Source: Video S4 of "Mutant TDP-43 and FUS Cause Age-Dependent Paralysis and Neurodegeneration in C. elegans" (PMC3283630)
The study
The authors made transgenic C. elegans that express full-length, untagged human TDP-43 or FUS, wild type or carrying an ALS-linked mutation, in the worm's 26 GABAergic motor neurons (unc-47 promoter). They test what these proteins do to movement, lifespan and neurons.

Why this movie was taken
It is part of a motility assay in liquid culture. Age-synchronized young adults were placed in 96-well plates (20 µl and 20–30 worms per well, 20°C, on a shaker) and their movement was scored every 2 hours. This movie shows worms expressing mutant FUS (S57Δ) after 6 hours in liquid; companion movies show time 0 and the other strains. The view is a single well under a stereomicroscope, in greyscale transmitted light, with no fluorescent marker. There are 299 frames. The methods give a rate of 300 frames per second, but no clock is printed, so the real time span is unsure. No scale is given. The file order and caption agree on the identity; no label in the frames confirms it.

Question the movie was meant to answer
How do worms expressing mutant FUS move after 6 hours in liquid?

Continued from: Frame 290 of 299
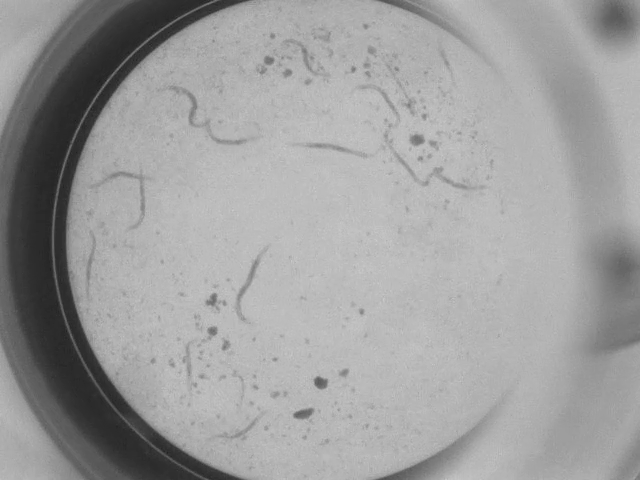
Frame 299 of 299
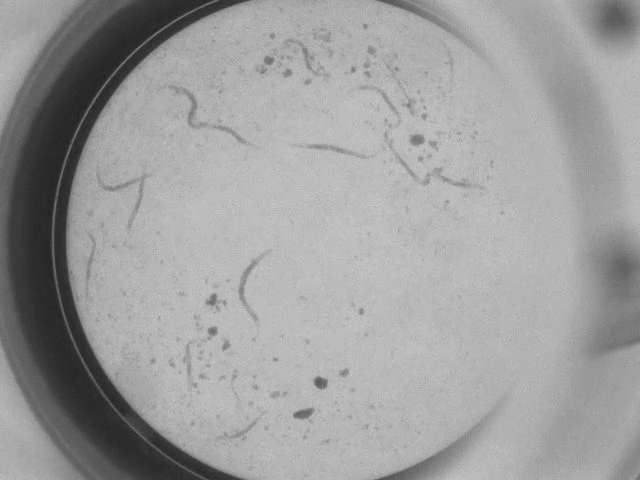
The well ends as it ran: motor circuits in some worms alternate and propagate bends, while others lack sustained drive. The lower swimmer carries its hook into a C by frames 295–296, and its tip straightens as the bend reaches mid-body by 299. Its upper neighbour drops its leading end by 293 and forms an arch by 295–299, about 16 frames after its last, while the old U shifts tailward. The faint worm in the lower debris passes through its C near 292 and reverses, still in rhythm.

The horizontal crossed worm lifts its outer end from 293 and forms a U by 299, roughly 32–34 frames after its previous one, so its slow rhythm persists despite quick switches. Its partner opens its lower hook by 295, showing that contracted muscle can lengthen.

The arched worm keeps its tight S and its horizontal neighbour barely changes. After 6 hours, this FUS S57Δ well shows uneven motility rather than uniform paralysis. Variable GABAergic dysfunction could explain it, but quiescence or fatigue remain possible, and one well cannot attribute it to the mutation.

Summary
In *C. elegans*, cholinergic neurons contract muscle on one side of the body while GABAergic neurons relax the other, and swimming requires rapid alternation between the two. Here FUS S57Δ is made only in the GABAergic cells, but neither those cells nor the protein is visible.

Two central worms swim through most of the movie, starting each bend at one end and passing it along the body. The lower cycles regularly in about 24 frames at first, the upper in about 20 early and 17 later. Both drift roughly a body length toward their bend-initiating ends, supporting those ends as heads. The upper falters once, holding a U at frames 151–169. The lower falters twice: it skips a reversal at about 124–140 and stays nearly straight at 221–232, and its last cycles lengthen to about 28–29 frames.

A small, faint worm in the lower debris alternates slowly, curls into a ring until about frame 197, then alternates every 19 frames or so. The horizontal crossed worm quickens from one very slow cycle to about 30–32 frames. The arched worm flattens by about 160–210, re-bends, and tightens into an S when the swimmer's tip reaches it (276–280). The wall-side worm, a worm near the opposite wall and others bend slowly or intermittently. There is no shared decline within the movie.

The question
After 6 hours, these worms move unevenly. Of about fifteen discernible, two swim for most of the movie (frames 1–27, 240–258, 279–299), a third joins after about frame 205, several bend slowly or in bursts (130–162, 265–299), and the rest hardly change (compare 1, 113, 175, 258 and 299). It is not uniform paralysis. Overlap prevents an exact fraction.

At 300 frames per second the cycles would be implausibly fast. Non-transgenic worms in the companion movies mostly cycle in about 15–17 frames at both time points, so the true rate is probably near 30 per second and the two swimmers run at about 1.2–1.8 Hz. The same strain at time 0 cycles in about 15 frames, and worms making wild-type FUS for 6 hours in about 14–17. This fits slowing and loss of swimmers with time in mutant FUS worms, and other work reports paralysis of this strain within hours in liquid (PMC3407135). But each movie is one short well with different lighting and magnification, and a few non-transgenic worms are also still at 6 hours.

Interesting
1. The horizontal crossed worm switches sides in about 7–10 frames at times, yet its rhythm stays slow. Its muscles may work well while the drive initiating each switch is irregular. Confidence is moderate for the pattern, low for the cause. Track single-worm curvature in mutant, wild-type FUS and non-transgenic animals, with calcium imaging of muscle and GABAergic neurons.

2. Worms stop and restart: both swimmers miss beats, and the faint worm leaves a ring to alternate at near-swimmer pace. This could be a turn, quiescence or a transient circuit failure. Wild-type worms in liquid also alternate swimming with quiescent bouts lasting minutes, and loss of GABA increases quiescence (PMC2834598), so these causes overlap. Confidence is high that the interruptions occurred, low on cause. Longer recordings could measure pause frequency; optogenetic activation of GABAergic neurons could test whether it shortens pauses.

3. A nearly straight body in the lower-left debris shows no movement in any frame, while others in the same well swim. It could be paralysed, quiescent, trapped or dead. Confidence is high for its stillness, low for its state. Test touch or blue-light responses, transfer to agar, then stain FUS and examine GABAergic axons individually.

